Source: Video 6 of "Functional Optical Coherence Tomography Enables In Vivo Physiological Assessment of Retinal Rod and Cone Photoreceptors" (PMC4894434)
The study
The authors image the retina of living, anaesthetised adult northern leopard frogs (Rana pipiens) with near-infrared OCT, stimulate it with visible (532 nm) light, and map intrinsic optical signals (IOSs), i.e. stimulus-related changes in reflected light. No dye or genetic label is used. In this frog, rod and cone outer segments lie at different depths.

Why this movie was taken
It is the light-condition half (background about 200 cd·s/m², as printed) of a comparison with a dark condition. It is a single panel showing a cross-section (B-scan), with retinal depth running vertically. Colours appear to encode signal change rather than anatomy; no colour key is printed, so which colours mean increase or decrease is not certain. In the matching figure, images are averages of 10 frames (100 ms interval); the movie probably follows this, but no clock or scale bar is printed. Flash length and which frames precede the flash are not stated for this movie.

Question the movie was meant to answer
Under background light, where across the retinal depth do reflectance changes appear, and how do they change over time?

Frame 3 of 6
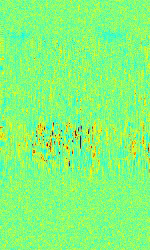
The frog retina passes light through its inner neurons before it reaches the rods and cones, whose outer segments are stacks of opsin-packed membrane backed by the pigment epithelium. A photon activates opsin, which drives transducin and phosphodiesterase; cGMP falls, cation channels close, and the cell hyperpolarises and signals less to bipolar cells. In other work, bright flashes make Xenopus rod outer segments shorten within tens of milliseconds and stay short for seconds (PMC7384764), a change OCT could detect without dye. Here the steady background should desensitise the rods, leaving light-adapted cones a larger share of any flash response.

The photoreceptors switch on abruptly. The two preceding maps are quiet at all depths, and now one deep band changes strongly, its fluctuation about 2.6 times higher, within one map interval (about 100 ms if the figure's timing applies). The flash therefore probably fell just before this map; companion recordings also turn on at their third map. The band matches the bright outer-retinal layers of companion structural scans, in which the inner surface faces up. Its strongest spots, nearly all of one sign, lie in a central stretch among milder opposite changes, with a weaker group near one edge. Inner layers rise only faintly and the space beyond the retina stays near noise. Motion of the whole retina should also have disturbed the textured inner layers, so a local photoreceptor response fits better, though motion is not excluded. The band cannot yet be divided into rod and cone signals.

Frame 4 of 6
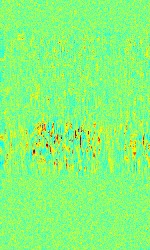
The outer retina holds its response rather than spreading or ending it: the strongest reflectance change stays in the same deep band, in the same central stretch and the weaker edge group, at almost unchanged overall strength. Most strong sites keep their sign, and several individual spots persist in place, including the long streak aligned with depth, as expected if particular photoreceptors, or small clusters of them, stay optically altered between maps. Random noise would not repeat this way. A single small displacement of speckle at the flash could, although a whole-eye shift should also alter the inner layers, which remain weak.

Other spots fade, strengthen or appear, so the local signals do not follow one shared time course. Outer segments probably undergo small changes in length, spacing or scattering, and interference can turn similar changes into opposite signs. At the inner surface, one of the faint patches seen in the previous map reverses sign and the other nearly fades. Such patches were already fluctuating in the two maps before the response began, so they are probably not driven by the flash; blood moving in surface vessels is a likelier source. The band neither shifts nor splits in depth, so cone dominance remains an expectation, not a finding.

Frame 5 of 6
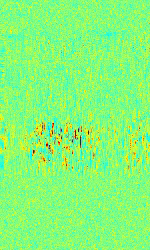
The photoreceptor layer is sustaining its optical change without recovering. The long depth-aligned streak, the short one beside it and several compact spots hold their places for another map. If maps are about 100 ms apart, as in the figure, these sites have stayed altered for at least 0.2 s, longer than a momentary scattering flicker. An outer segment that shortens quickly and relaxes over seconds, as isolated Xenopus rods do (PMC7384764), would give this abrupt start and plateau. Slow swelling fits less well, because the band's overall strength has not grown since it appeared. Continuing eye drift also fits poorly with that constancy, though one small shift at the start remains possible.

The response keeps its distribution across the retina. A few sites in the inner half of the band strengthen and the edge group has fewer of its strongest spots, but the average change in each region is steady, so these are local fluctuations. The inner half carries the larger change, as it has since onset. Frog cone outer segments generally sit closer to the inner retina than those of most rods, so this is compatible with cones, but changes persist through the band's full depth and rods are not excluded. A faint patch at the inner surface strengthens again where one lay two maps ago, consistent with a fluctuating surface vessel rather than an inner-retinal response.

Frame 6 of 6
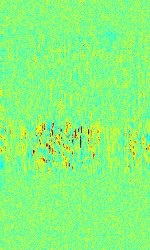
The photoreceptor layer ends the movie still optically altered, with no sign of recovery. The long depth-aligned streak and most strong spots keep their places and sign. The short streaks just inward of the long one strengthen, and a deep spot that had faded after onset returns, but the band as a whole is only a few percent stronger than when it appeared. The response is thus better described as a plateau with local fluctuation than as a build-up, which gives no specific support to slow osmotic swelling. A rapid outer-segment deformation that outlasts the recording fits better. The map also resembles the first response map more closely than the second map did, which argues against steady eye drift across speckle.

The edge group keeps the same average strength, so its apparent loss of strong spots in the previous map was not a narrowing of the response. Sites also strengthen deep in the band, which weakens the hint of a cone-side bias: rods and cones may both contribute. Inner layers carry a faint change that partly repeats from map to map, slightly more than tissue-free noise does, so a weak inner-retinal component or slight motion is possible, but a clear post-receptor response is not seen. The diffuse patch at the inner surface persists near one site and probably belongs to a vessel.

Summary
Frog rods and cones turn photon capture into a fall in cGMP, channel closure and hyperpolarisation. In other work, flashes also make Xenopus rod outer segments shorten within tens of milliseconds and recover over about 10 s (PMC7384764); slower swelling has been proposed for the optical lengthening seen in other eyes (PMC9013890). Under this steady background, rods should be desensitised and cones should carry more of any flash response.

The first two maps are quiet at every depth. In frame 3 strong reflectance change appears abruptly in one deep band, matching the photoreceptor layers of companion structural scans, and its fluctuation rises about 2.6-fold. The strongest spots are nearly all of one sign, among milder opposite changes, mainly in one central stretch. Many kept place and sign through frame 6 while others fluctuated, and overall strength stayed within a few percent. If maps are 100 ms apart, this plateau spans about 0.3 s. Inner layers changed only weakly. The sudden start and plateau favour fast outer-segment deformation over slow swelling or continuing drift. One small displacement at the flash is not excluded, but a whole-eye shift should have altered the inner layers more.

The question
The movie answers most of it. Strong change lies in one deep band, the outer retina, in every frame from 3 to 6 and in neither frame before. Inner layers show weak, scattered change that partly repeats, so a small inner component is possible but a clear post-receptor response is not seen. Over time the response turns on within one map interval, keeps its depth and holds a plateau to the end; recovery is not recorded. The flash probably fell between frames 2 and 3, but it is not marked, and the quiet maps may themselves form the baseline, which would make them look somewhat quieter. Change is larger in the inner half of the band, yet it spans the full depth without separating into rod and cone levels, so cone dominance is not shown. The dark-condition movie also turns on at its third map, holds a plateau and is strongest toward the inner part of its band, so that bias is not evidently a product of the background. The two scans are different fields, which limits any comparison of strength or depth.

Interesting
First, faint patches at the inner surface fluctuate and reverse sign from frame 1 onward, before any photoreceptor response. They are therefore unlikely to be a flash response. Frogs have vessels on the vitreal surface, so changing blood flow is probable; OCT angiography would test it.

Second, those patches sit directly over the quieter stretches of the photoreceptor band, one over the gap between the central stretch and the edge group and one over the opposite flank. Where the surface fluctuates most, the band responds least (correlation about -0.8, already true using only the pre-response maps), and a weaker version appears in the dark movie. Vessel shadow is thus a better explanation for the gap than a local difference in photoreceptors. Raw OCT of the same field, or moving the stimulus, would settle it.

Third, neighbouring photoreceptor sites differ in sign and strength, but the strongest changes nearly all go one way. A relative-change scale could produce this, because reflectance can rise by more than it can fall, and interference may give similar deformations opposite signs. The persistence is clear, its cause is not. Phase-sensitive OCT could measure length change directly, and recordings without a flash would show how much motion contributes.

